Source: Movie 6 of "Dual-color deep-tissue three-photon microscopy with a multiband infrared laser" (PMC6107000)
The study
The authors build a laser emitting pulses at 1.3 and 1.7 µm together, to excite green and red fluorescent proteins by three-photon absorption, and try it on several nervous tissues.

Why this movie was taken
It tests the source on live, dual-labelled tissue. The chick neural tube was electroporated at embryonic day 2; about a day later it was slit along the midline and the electroporated side mounted in agarose in medium at 37 °C. The methods for live explants list plasmids for EGFP (cytoplasm), H2B-mRFP (chromatin) and Neurog2, a proneural gene used to induce neural differentiation. This movie's caption says only GFP and RFP, so the compartments labelled here are not certain. Green is GFP and red is RFP; grey is presumably third-harmonic generation (THG), a label-free signal showing tissue structure. Single merged panel; printed clock 0 to 255 min, 18 frames, so about 15 min apart if evenly spaced. Scale bar length not stated for this movie.

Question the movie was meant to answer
What do the labelled cells and surrounding tissue do over about four hours of this imaging?

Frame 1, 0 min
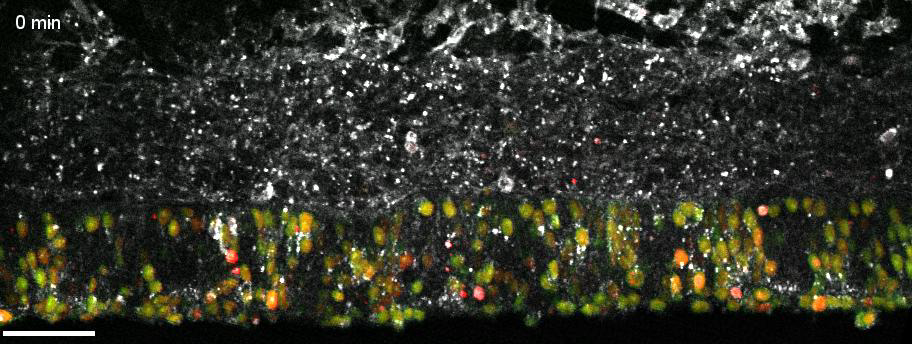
This is a developing chick neural tube wall, a pseudostratified epithelium whose elongated progenitors normally span from the lumen to the basal lamina. In such tissue, nuclei move with the cell cycle: S phase occurs away from the lumen, G2 nuclei travel apically, mitosis takes place at the lumen, and daughters return basally or detach and differentiate as neurons. In chick at about this stage S and G2 together last 4–6 h (PMC10609122), so about four hours should catch individual nuclear journeys and divisions, and test whether the explant keeps its architecture.

At the start the epithelium looks largely intact. Electroporated cells form a dense band ending sharply at the neighbouring unlabelled tissue, probably mesoderm beyond the basal surface; the opposite free edge is probably the apical surface opened by the slit. Oval bodies staggered through the band, often stacked in columns, fit nuclei at different cycle phases. Round and flattened ones line the free edge, where mitoses are expected, and one doubly labelled body already protrudes beyond it. Most carry both GFP and RFP in varying ratios, suggesting unequal plasmid uptake or expression; the shared compact shape suggests nuclei or cell bodies, without settling the compartments. THG probably marks lipid-rich droplets and interfaces. A few compact, RFP-dominant bodies, some beside THG-bright clusters, could be stressed or dying cells, which one frame cannot establish.

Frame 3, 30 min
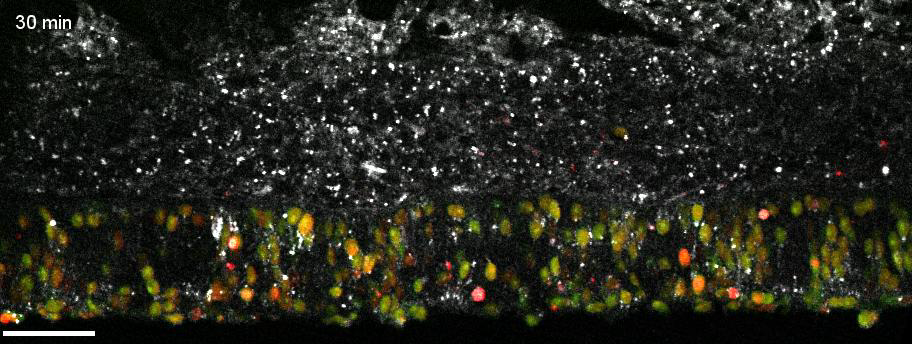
Over half an hour the epithelium holds its architecture while individual labelled bodies, probably nuclei, make short, uncoordinated shifts. Many stay recognizable and move less than their own length, as expected when progenitors stay anchored and nuclei shift singly, without the sheet flowing. One RFP-rich body beside a THG-bright column creeps basally by about its own diameter, while another near the apical side stays put. Neither visibly breaks up, so if they are dying they are not fragmenting or being cleared quickly.

A bright, rounded apical body shrinks by 15 min and is gone at 30. It may have divided or left the optical plane, and no daughter pair is visible to show mitosis.

The outer, unlabelled tissue changes more: its THG network becomes clumpier and its specks rearrange, from mesenchymal movement, a small focal shift, or both. A doubly labelled cell appears there, possibly an emigrating neural crest cell, but its origin was not seen.

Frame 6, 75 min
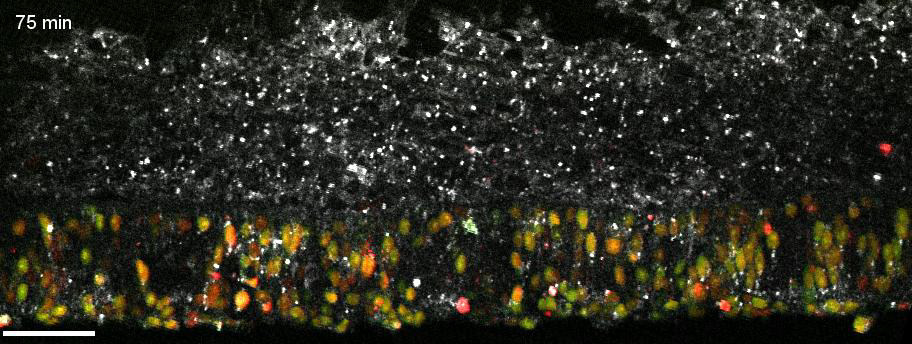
The progenitor layer keeps its pseudostratified order while individual nuclei, or cell bodies, shift independently along the apicobasal axis. The whole wall also drifts slightly apically, so motion counts only relative to neighbours. Beside the former THG-bright column, a doubly labelled body moves basally against that drift and stretches lengthwise, consistent with a nucleus squeezing between packed cells. Nearby, an apical body rounds and enlarges, perhaps approaching mitosis, though it has not divided and focus could contribute.

The RFP-rich body I described beside that column now looks like two: this intact elongating one and a compact, THG-bright companion that has disappeared, with most of the column, by clearance or by leaving the plane. Another compact RFP-rich body near the apical side persists.

At mid-depth, some cells may be dying. RFP-dominant specks collect at the basal end of a bright doubly labelled oval from 60 min, as debris beside or inside a neighbour would. Close by, an RFP-rich oval is small by 60 min, and at 75 min its place is taken by a THG-outlined body with almost no label; its death, or a different cell entering the plane, could explain this.

Toward the basal side, a ragged, GFP-dominant patch emerges, possibly a fragmenting or fast-moving cell. In the outer tissue, the doubly labelled cell is lost from view after 45 min while an RFP-rich body grows more prominent, so neither gives a continuous migration path.

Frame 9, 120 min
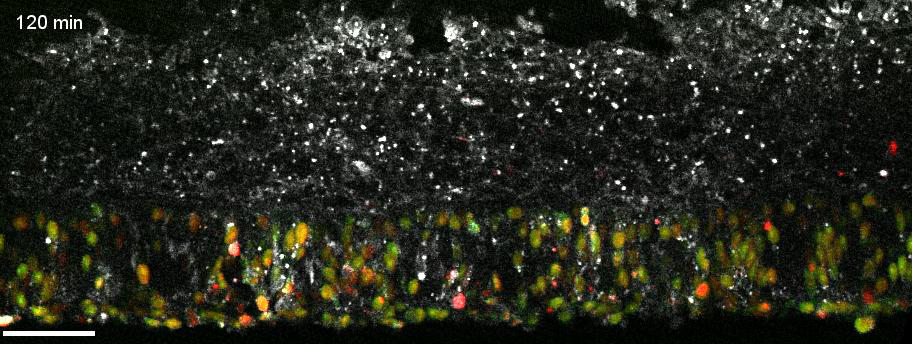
The epithelium keeps its order, and the clearest directed movement is now apical. The body that had rounded and enlarged near the apical side travels steadily to the free edge, slightly more than its own diameter in 45 minutes, while its immediate neighbour moves much less, so tissue drift does not explain it. The direction fits a G2 nucleus approaching the lumen, where progenitors divide. Yet the body becomes roughly 40% smaller in area and more RFP-dominant, so a condensing cell being squeezed out apically is also possible. No division is visible.

A second apical body, lobed and doubly labelled, is conspicuous at 90 min; by 105 min only small, scattered labelled pieces lie in its place. Fragmentation of a dying cell fits best, because the pieces are much smaller than neighbouring nuclei, although division or loss of focus cannot be excluded. At mid-depth the RFP-dominant specks beside the bright oval largely disappear by 120 min, while the neighbouring unlabelled body becomes strongly THG-bright at 90 min.

The basally moving, stretched body shortens and holds its position near the basal side. A compact RFP-rich, THG-bright body appears against its apical end by 90 min and persists. It resembles the companion I thought might have been cleared, making a return to the imaging plane more likely, though it could be a newly condensed dying cell.

The ragged GFP-dominant patch fades in place, weakening the fast-moving-cell idea. Faint GFP- and THG-bearing strands aligned apicobasally become clearer, probably elongated cell processes.

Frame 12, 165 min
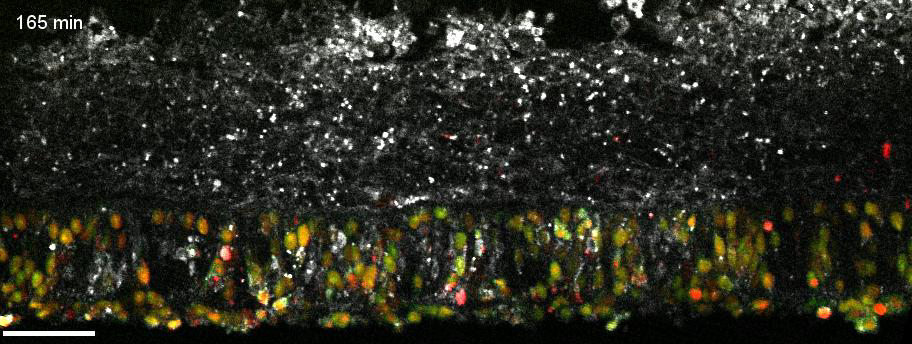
The body that reached the free edge breaks up there instead of producing daughters. At 135 min it is a compact RFP-dominant body at the edge, by 150 min it is ragged, and by 165 min only dim RFP-bearing patches remain. This favours condensation and extrusion or death over the mitotic reading I gave its journey, though it could also have left the plane.

The progenitor layer keeps its columns, and a second body moves apically. This small doubly labelled body descends by more than its own length, quickest after 135 min, stopping about one body length short of the free edge. The paired ovals above it, near the basal side, shift much less, so tissue drift explains little. G2 nuclear migration toward the lumen fits, but no daughter pair is resolved.

A neighbouring bright apical body holds its place. By 150 min a thin GFP-bearing strand runs basally from it, probably its anchoring process, which supports GFP outside the nucleus in at least some cells.

The compact RFP-rich, THG-bright body persists unfragmented, while the oval on its basal side shrinks and dims. The other long-lived RFP-rich body, near the apical side, becomes smaller, and RFP-rich specks collect basal to it from about 135 min, suggesting debris from a dying cell. Along the free edge, round RFP-rich bodies become prominent while the labelled apical row thins; condensed chromatin, stress or refocusing could explain them.

THG strengthens along columns within the epithelium and along part of its basal border, while rounded cells bulge from the outer tissue edge. Some remodelling or cell stress is possible, though a focal shift probably contributes.

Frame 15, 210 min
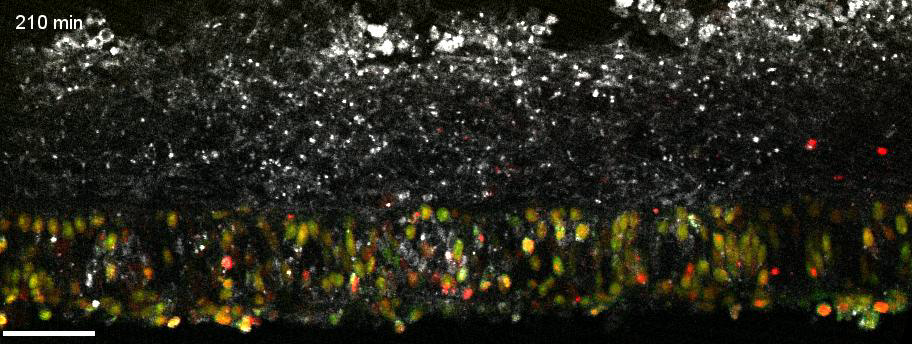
The epithelium keeps its columns, but mid-depth nuclei or cell bodies turn over more abruptly than before. Most keep their places until 180 min; by 195 min a large doubly labelled oval and several neighbours are replaced by differently shaped bodies. Many changing together suggests a small plane shift rather than coordinated migration. The outer tissue's THG pattern changes no more than usual in that step, so the shift may be a tilt or deformation of the wall itself. A GFP-rich oval at the basal edge and a dim RFP-bearing body just outside it persist, so independent nuclear movement may contribute. By 210 min narrow, apicobasally stretched bodies fit nuclei squeezed between neighbours, but none has a continuous path.

The long-lived compact RFP-rich body at mid-depth remains unfragmented, having crept apically by more than its own diameter since 90 min. In the central columns, more RFP-rich specks accumulate amid THG-bright material around 180–195 min, beside the shrinking apical RFP-rich body, possibly debris from dying cells.

More labelled bodies bulge from the free edge, joining the one that has protruded since the start, and gaps open in the apical row by 195 min. Two round RFP-dominant bodies have stayed at the edge since about 150 min without dividing, so extrusion or damage fits better than brief mitotic rounding.

THG along the basal border fades, weakening my earlier suggestion of remodelling there. In the outer tissue, the doubly labelled cell seen at 15–45 min reappears at the same place at 180 min and is gone again by 195, so it probably stayed put while the plane moved. Another RFP-rich body appears there by 195 min and persists, its origin unseen.

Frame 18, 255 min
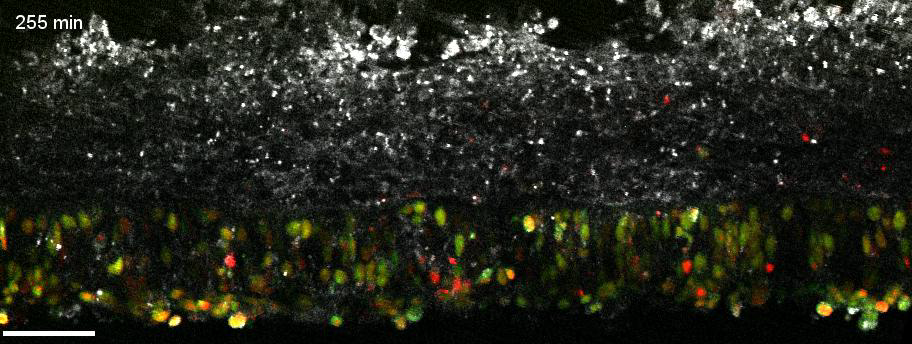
The epithelium ends the recording with its pseudostratified order intact, while cells near the middle of the band probably become stressed or die. There, RFP-rich bodies near the apical side go from two at 225 min to an irregular cluster with a separate neighbour at 255 min. They occupy the site of the apical RFP-rich body present from the first frame, which can no longer be recognized as one intact body. Condensed chromatin and fragments of dying cells would fit, as could nuclei entering the plane.

The wall also loses most of its THG-bright droplets: about 36 are countable at 210 min and 10 at 255 min, while the outer tissue keeps roughly 150. The loss is therefore confined to the wall, by consumption or clearance of lipid-rich droplets, or because a tilting plane meets a different part of the cells; dimming of the whole image would not spare the outer tissue.

Beside the RFP-rich cluster, a GFP-rich, apicobasally stretched body holds its mid-depth position with a small RFP-rich body at its apical end, so the disturbance is local. Along the free edge, several rounded bodies remain bulged without resolving into daughter pairs, which favours extrusion or damage at the cut surface over brief mitotic rounding.

Just outside the basal border, a dim RFP-bearing body lies flattened along the tissue boundary. In the outer tissue, one compact RFP-rich body dims to small specks by 255 min, possibly fragmenting. Over four hours, apical movements are supported, one of them ending in apparent breakup at the free edge; division and emigration remain unproven.

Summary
The chick neural tube wall is a pseudostratified epithelium. In such tissue, progenitors normally span from lumen to basal lamina while their nuclei move basally for S phase and apically to divide. Here, labelled bodies, probably nuclei or cell bodies, stay staggered in columns from 0 to 255 min, and the basal boundary stays sharp, so the wall keeps its overall architecture.

Within it, bodies move individually. One shifts basally and elongates by 75 min. Another travels to the free edge by 120 min past a nearly stationary neighbour, shrinking and becoming RFP-dominant, then breaks up there by 150–165 min. A second moves apically by 165 min, stopping about a body length short of the edge. The movements resemble interkinetic nuclear migration, but the first may instead be a condensing cell being extruded, and no division is resolved. Around 195 min many mid-depth bodies change together, probably through a small shift or tilt of the plane within the wall.

Signs of cell stress begin early and spread. RFP-dominant specks gather at mid-depth at 60–90 min, a lobed apical body is replaced by scattered pieces between 90 and 105 min, and from about 135 min specks collect beside a shrinking RFP-rich body. The labelled apical row thins from 150 min, and more bodies join the one that bulged from the free edge at the start. THG-bright droplets in the wall fall to a small fraction by 255 min. The outer, probably mesodermal tissue shows rounder THG-bright cells at its margin.

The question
The movie answers partly. Labelled cells remain within an ordered epithelium, and individual bodies move along the apicobasal axis. The clearest evidence is the apical movement between 75 and 120 min and again from 120 to 165 min, with a possible basal movement at 30–75 min. The surrounding tissue remains in place while its THG texture and marginal cells change, but movement and focus cannot be fully separated. One doubly labelled outer cell seen at 15–45 min reappears in the same place at 180 min, so focus does matter.

Mitosis, neuronal differentiation and emigration are not shown, because no daughter pair, fate marker or continuous path is visible. Breakup, specks and late bulging suggest stress or death without proving it. The companion two-hour explant also has RFP-only specks from its first frame, so they need not result from this recording. Fifteen-minute sampling of one plane, uncertain compartments and no unimaged control limit the conclusions.

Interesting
The wall's THG-bright droplets decline from about 75 at 75–135 min to 10 at 255 min, while those in the outer tissue only fall from about 190 at 135 min to 150. One end of the wall loses them by about 150 min and the rest later. Progenitors may be consuming or losing lipid droplets, or the plane may have tilted. Confidence is high for the change in this plane, low for its cause. Z-stacks, a neutral-lipid dye and unimaged explants would separate these.

Labelled bodies fill about 65% of the apical row until 135 min, about half at 150–180 min and about 40% after 195 min, with bulging clusters between sparse stretches. Apical junctions may be failing and cells being extruded, or the plane may have tilted. Confidence is moderate for the change, low for the mechanism. A ZO-1 reporter, phospho-histone H3 and cleaved caspase-3 would help.

RFP-dominant bodies with little GFP recur in both tissues, but in the outer tissue they increase only slightly: one or two compact ones at most times up to 180 min, two from 195 min, and smaller ones at 255 min. They could be dying cells or phagocytes carrying debris, since mRFP keeps its fluorescence at lysosomal pH better than EGFP (PMC4207750), or crest cells. Confidence in the cause is low. Volume tracking with crest and macrophage markers would test this.

